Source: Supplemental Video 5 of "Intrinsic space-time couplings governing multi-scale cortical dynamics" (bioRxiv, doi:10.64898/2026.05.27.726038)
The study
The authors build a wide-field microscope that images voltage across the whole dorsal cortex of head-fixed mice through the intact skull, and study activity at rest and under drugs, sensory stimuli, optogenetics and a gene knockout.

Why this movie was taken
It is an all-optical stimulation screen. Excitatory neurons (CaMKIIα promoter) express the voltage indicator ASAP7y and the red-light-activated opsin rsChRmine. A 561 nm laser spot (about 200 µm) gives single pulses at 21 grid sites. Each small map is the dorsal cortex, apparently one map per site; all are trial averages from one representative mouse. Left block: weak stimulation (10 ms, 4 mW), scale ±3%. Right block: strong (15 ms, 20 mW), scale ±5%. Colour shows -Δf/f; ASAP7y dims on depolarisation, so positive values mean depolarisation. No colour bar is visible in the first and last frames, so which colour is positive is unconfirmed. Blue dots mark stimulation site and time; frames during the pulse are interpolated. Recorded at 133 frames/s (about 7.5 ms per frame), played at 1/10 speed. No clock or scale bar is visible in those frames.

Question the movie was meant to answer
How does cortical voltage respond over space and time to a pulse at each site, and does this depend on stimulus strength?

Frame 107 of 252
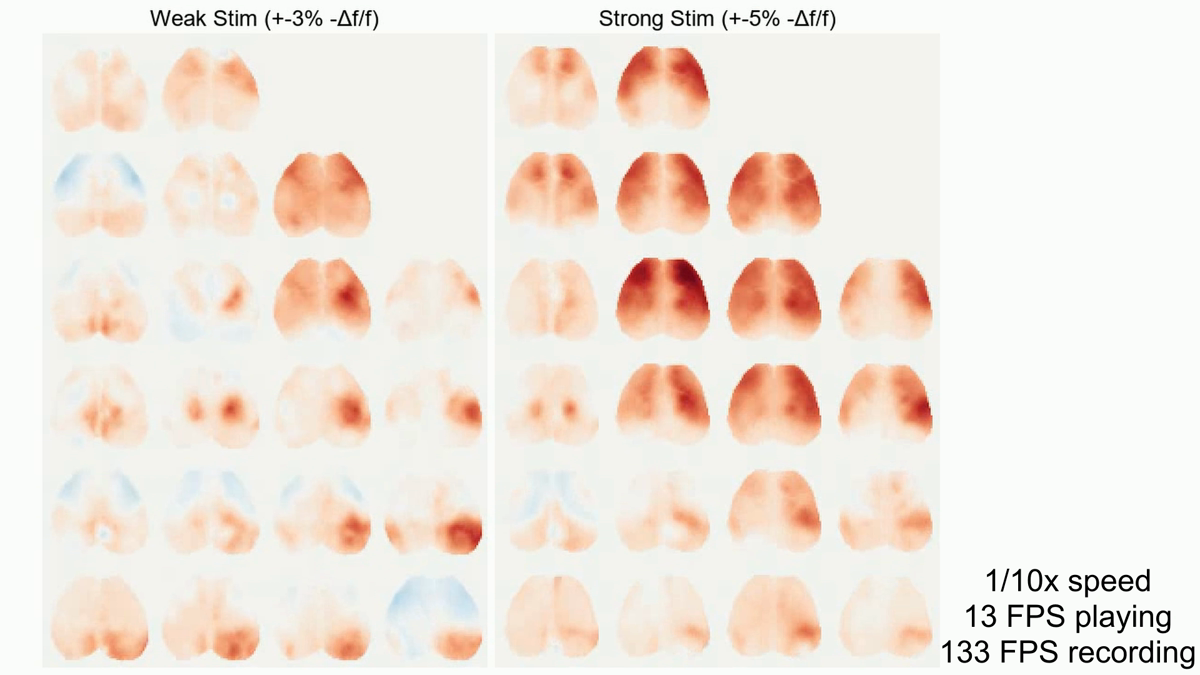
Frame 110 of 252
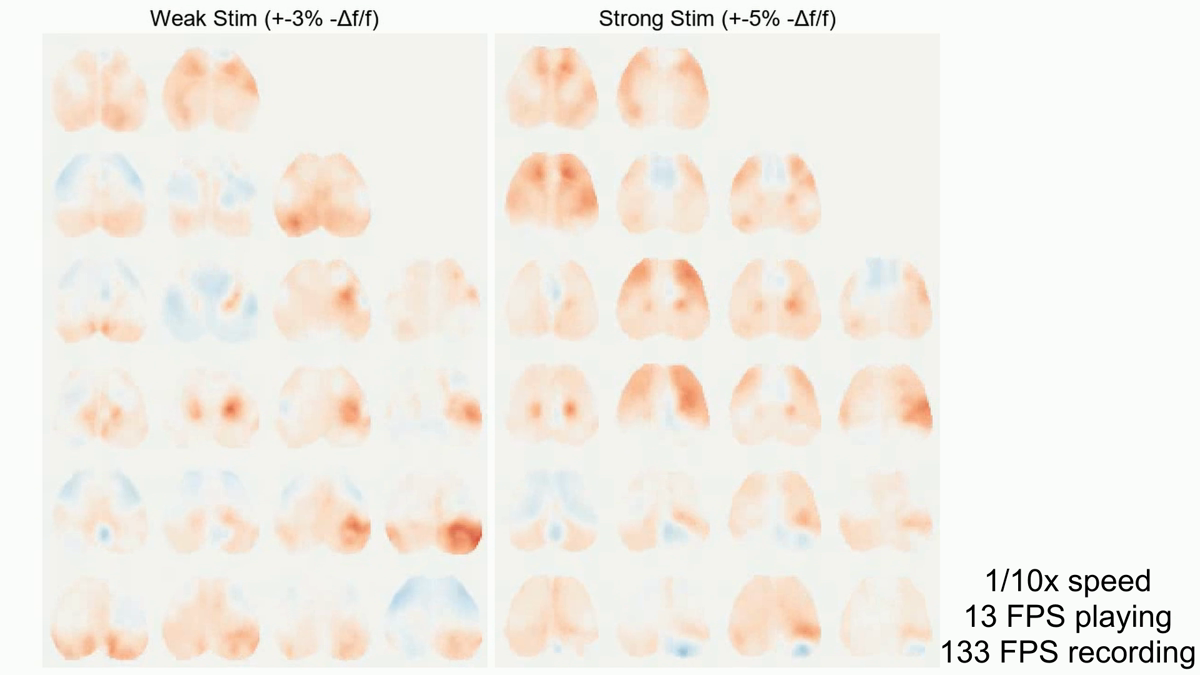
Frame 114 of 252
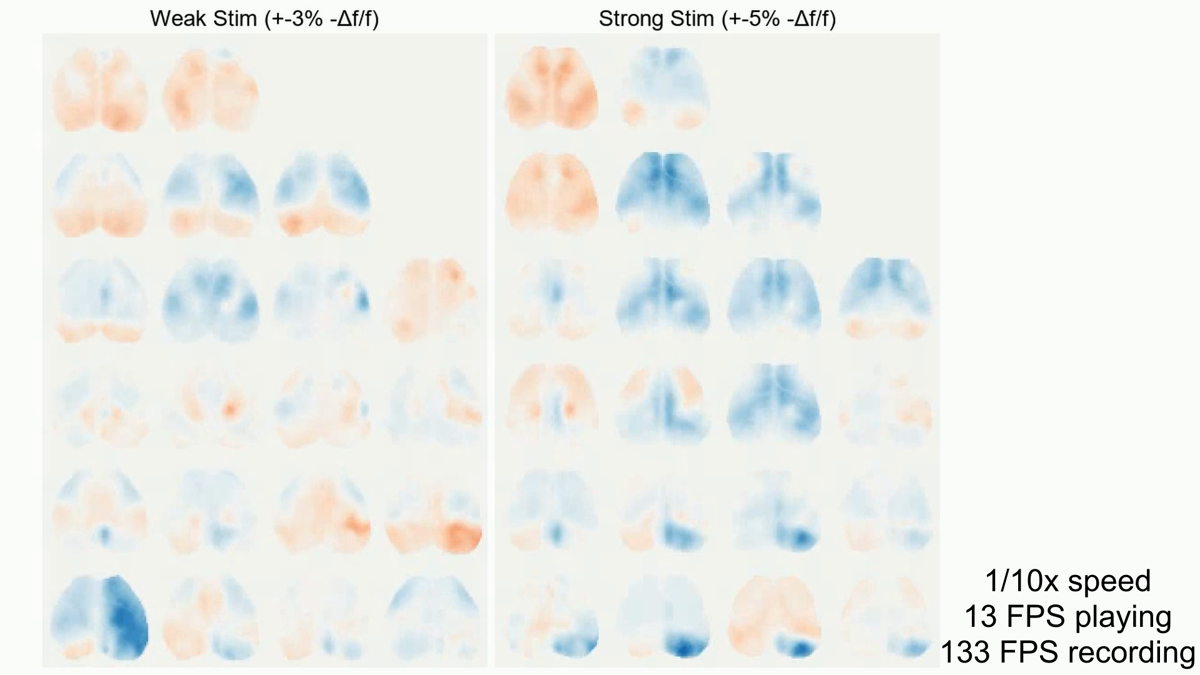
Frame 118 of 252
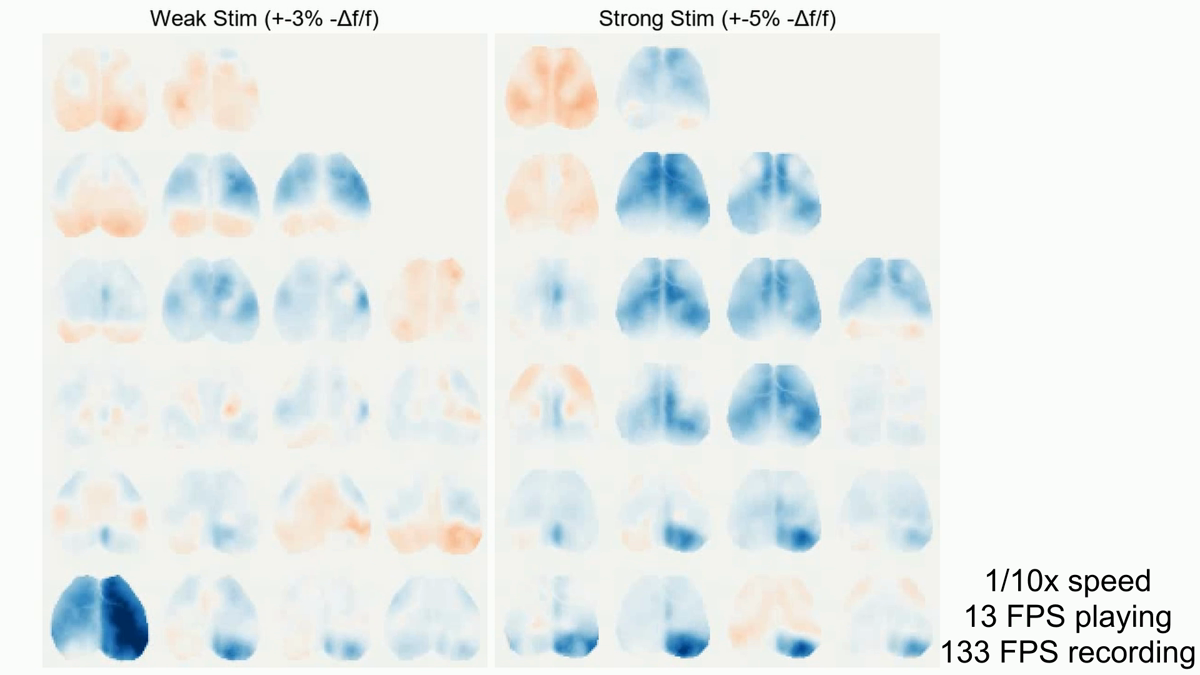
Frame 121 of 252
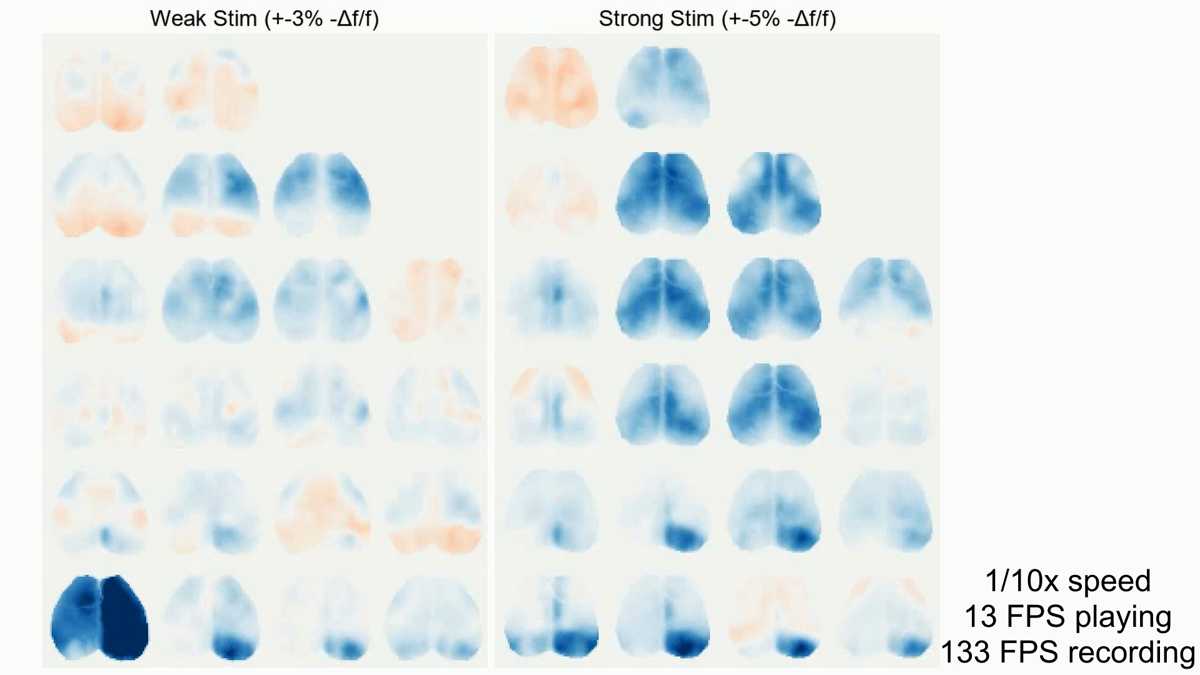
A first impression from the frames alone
One fixed mirror pair of central spots recurs in every phase, wherever the light was. Seen: residual depolarised foci at frames 107-114, deep negative foci at 134-149, rebound foci at 164-189 (195-215 in weak row 1 site 2) and late negative foci in strong row 4 site 3 (210-240) all seem to sit at about the same place, near row 4 site 2. In strong row 3 site 3 and row 4 site 3 the focus lies medial to or behind the lit spot. This weakens the notes' reading of a lit-site focus with its callosal partner. Inference: the pair could be a bilateral hub or resonant thalamocortical module where each phase ends last. A spot of high indicator gain could also magnify either sign.

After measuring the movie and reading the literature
Recurring mirror spots resemble a known resting network
In one averaged mouse, after light pulses at about a third of the strongly stimulated sites, leftover or rebounding voltage signals gather at one mirror pair of central cortical spots, which also appears before the light and resembles a resting network the paper already names.

Limits first: this is one averaged mouse, without atlas registration, brightness maps, single trials or silencing. The network identity below is therefore inferred.

After a strong pulse at frontal or central sites the cortex depolarises broadly, turns negative, rebounds and fades. The first reader saw one mirror pair of central spots in every phase, wherever the light fell. I decoded the colours and put all maps on one normalised grid.

The pair is real but less general. Within 0.06 of (0.37,0.55) on the right, the largest central peak sits there in 7 of 21 strong maps in the residual phase and 7 of 21 in the rebound, but in both for only 3 of 21. The lit sites range widely, so a lit-site focus with a callosal copy does not explain these maps. Single cases repeat it: weak row 1 site 2 late positive, strong row 4 site 3 late negative.

Much went against the claim. Deep negative foci are more medial (median |u| 0.26 against 0.35). Several posterior and lateral sites keep other foci, weak row 4 site 3 stays at its lit spot, and weak row 4 site 2 was lit on the pair. Over all 42 maps other places gather more foci than the pair in the rebound and negative phases. Only the rebound lingers there, in 11 of 11 timeable hemispheres, and it is not the last to end. A front-to-back wave could cause that.

I then looked without light. Pre-pulse frames factorise into a mirror component near the pair, and pre-pulse foci are about as concentrated there as later ones, though also elsewhere. Earlier pulses might contaminate these frames. In unstimulated Videos 1, 3 and 4, foci are enriched there in 6 of 9 panels and not in 3. A right seed finds its mirror in 8 of 9, but mirror correlation is high across cortex anyway.

Local gain is not excluded as a contributor: the hub follows its ring with slope 1.07-1.09. It cannot be the whole account, since the pair is sometimes positive inside a negative ring.

The paper names a matching network: the Medial Somatomotor element, paired central spots in Fig. 2h, recovered from evoked activity in Fig. 5g and Extended Data 9f; Extended Data 9g shows a rebound wave. My match is by shape and position across mice.

So an ordinary resting network, crossed by broad waves, is the likeliest account (about 70%). The resonant thalamocortical module is unsupported. The additions are the phase-by-phase positions and a small rebound delay.

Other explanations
1. Higher indicator gain or clearer skull at the spot, magnifying either sign: about 15% as main cause, possible contributor. For: hub follows ring with slope 1.07 (R) and 1.09 (L), r2 0.88 and 0.92, and up to 1.20 in the R rebound; pre-pulse SD is higher in hub than ring (R 0.106 vs 0.093, L 0.088 vs 0.085); DoG of SD positive in Video 1 (0.040/0.024). Against: that DoG is near zero or negative on at least one side in saline voltage, LSD voltage and diazepam calcium; hub is weaker than or opposed to its ring in 44% (R) and 37% (L) of samples with |ring|>0.1 (includes small differences); the pair is positive inside a negative ring in strong r3s2 at 184 (R 0.07 vs -0.13, L 0.16 vs -0.02) and r4s1 at 121 (R 0.06 vs -0.16, L 0.02 vs -0.11).
2. Resonant thalamocortical module in which each phase ends last: about 5%. For: rebound outlasts the ring in 11 of 11 timeable hemispheres. Against: not true of the other two phases; the rebound travels front to back, which alone could delay the hub against a ring that includes anterior cortex; the paper's ringing is strongest in RSP/visual cortex. Thalamus not imaged.
3. Lit-site focus plus callosal partner: about 5% as the general account. It fails for the strong frontal/lateral maps counted above, but suffices for weak r4s2 and the right focus of weak r4s3, and may hold at posterior-lateral sites.
4. Vessel or shared-mask artefact: about 5%; foci change sign and size by time and site. Haemodynamics are too slow for residual foci (inference).

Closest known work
Nearest, opened: the source preprint 10.64898/2026.05.27.726038. Same: bilateral central MS element at rest and recovered from evoked activity. Left as new: only the per-site, per-phase positions, i.e. the residual/rebound counts, the more medial trough, and the small rebound delay, all from one averaged mouse.
PMC10328504 (eLife 2023), opened: deep cortical electrical pulse in awake mice gives excitation, about 120 ms off period and rebound, with thalamic bursting. Same phase order; no fixed bilateral focus.
PMC7026117 (McGirr 2020), opened: spontaneous limb/barrel somatosensory motifs in voltage-dye imaging, and cites that unilateral optical stimulation evokes bilateral motifs. No site screen for rebound position.
PMC3622058 (2013 review), opened: describes Lim 2012 optogenetic/voltage-dye mapping with hub regions, one hemisphere; no rebound in the passages read. Lim 2012 (PMC3304170) not opened.
PMC8055070 seen in search only.

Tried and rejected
Repeated frames: samples shown about twice, no splice inside 73-252. Saturation: strong maps clip at 98-104; weak r6s1 clips and was left out of the NMF and gain tests. Dependence on lit site over right-side strong residual peaks: slopes 0.14 (u) and 0.24 (v), 16 maps; rebound -0.26 and 0.07, 10 maps; the search window limits these slopes. Zero-crossing timing: 'ends last' rejected for two of three transitions. Pure gain: tested by sign of contrast, not excluded as a contributor. NMF was not repeated at other ranks. Literature searches reach open PMC abstracts only.

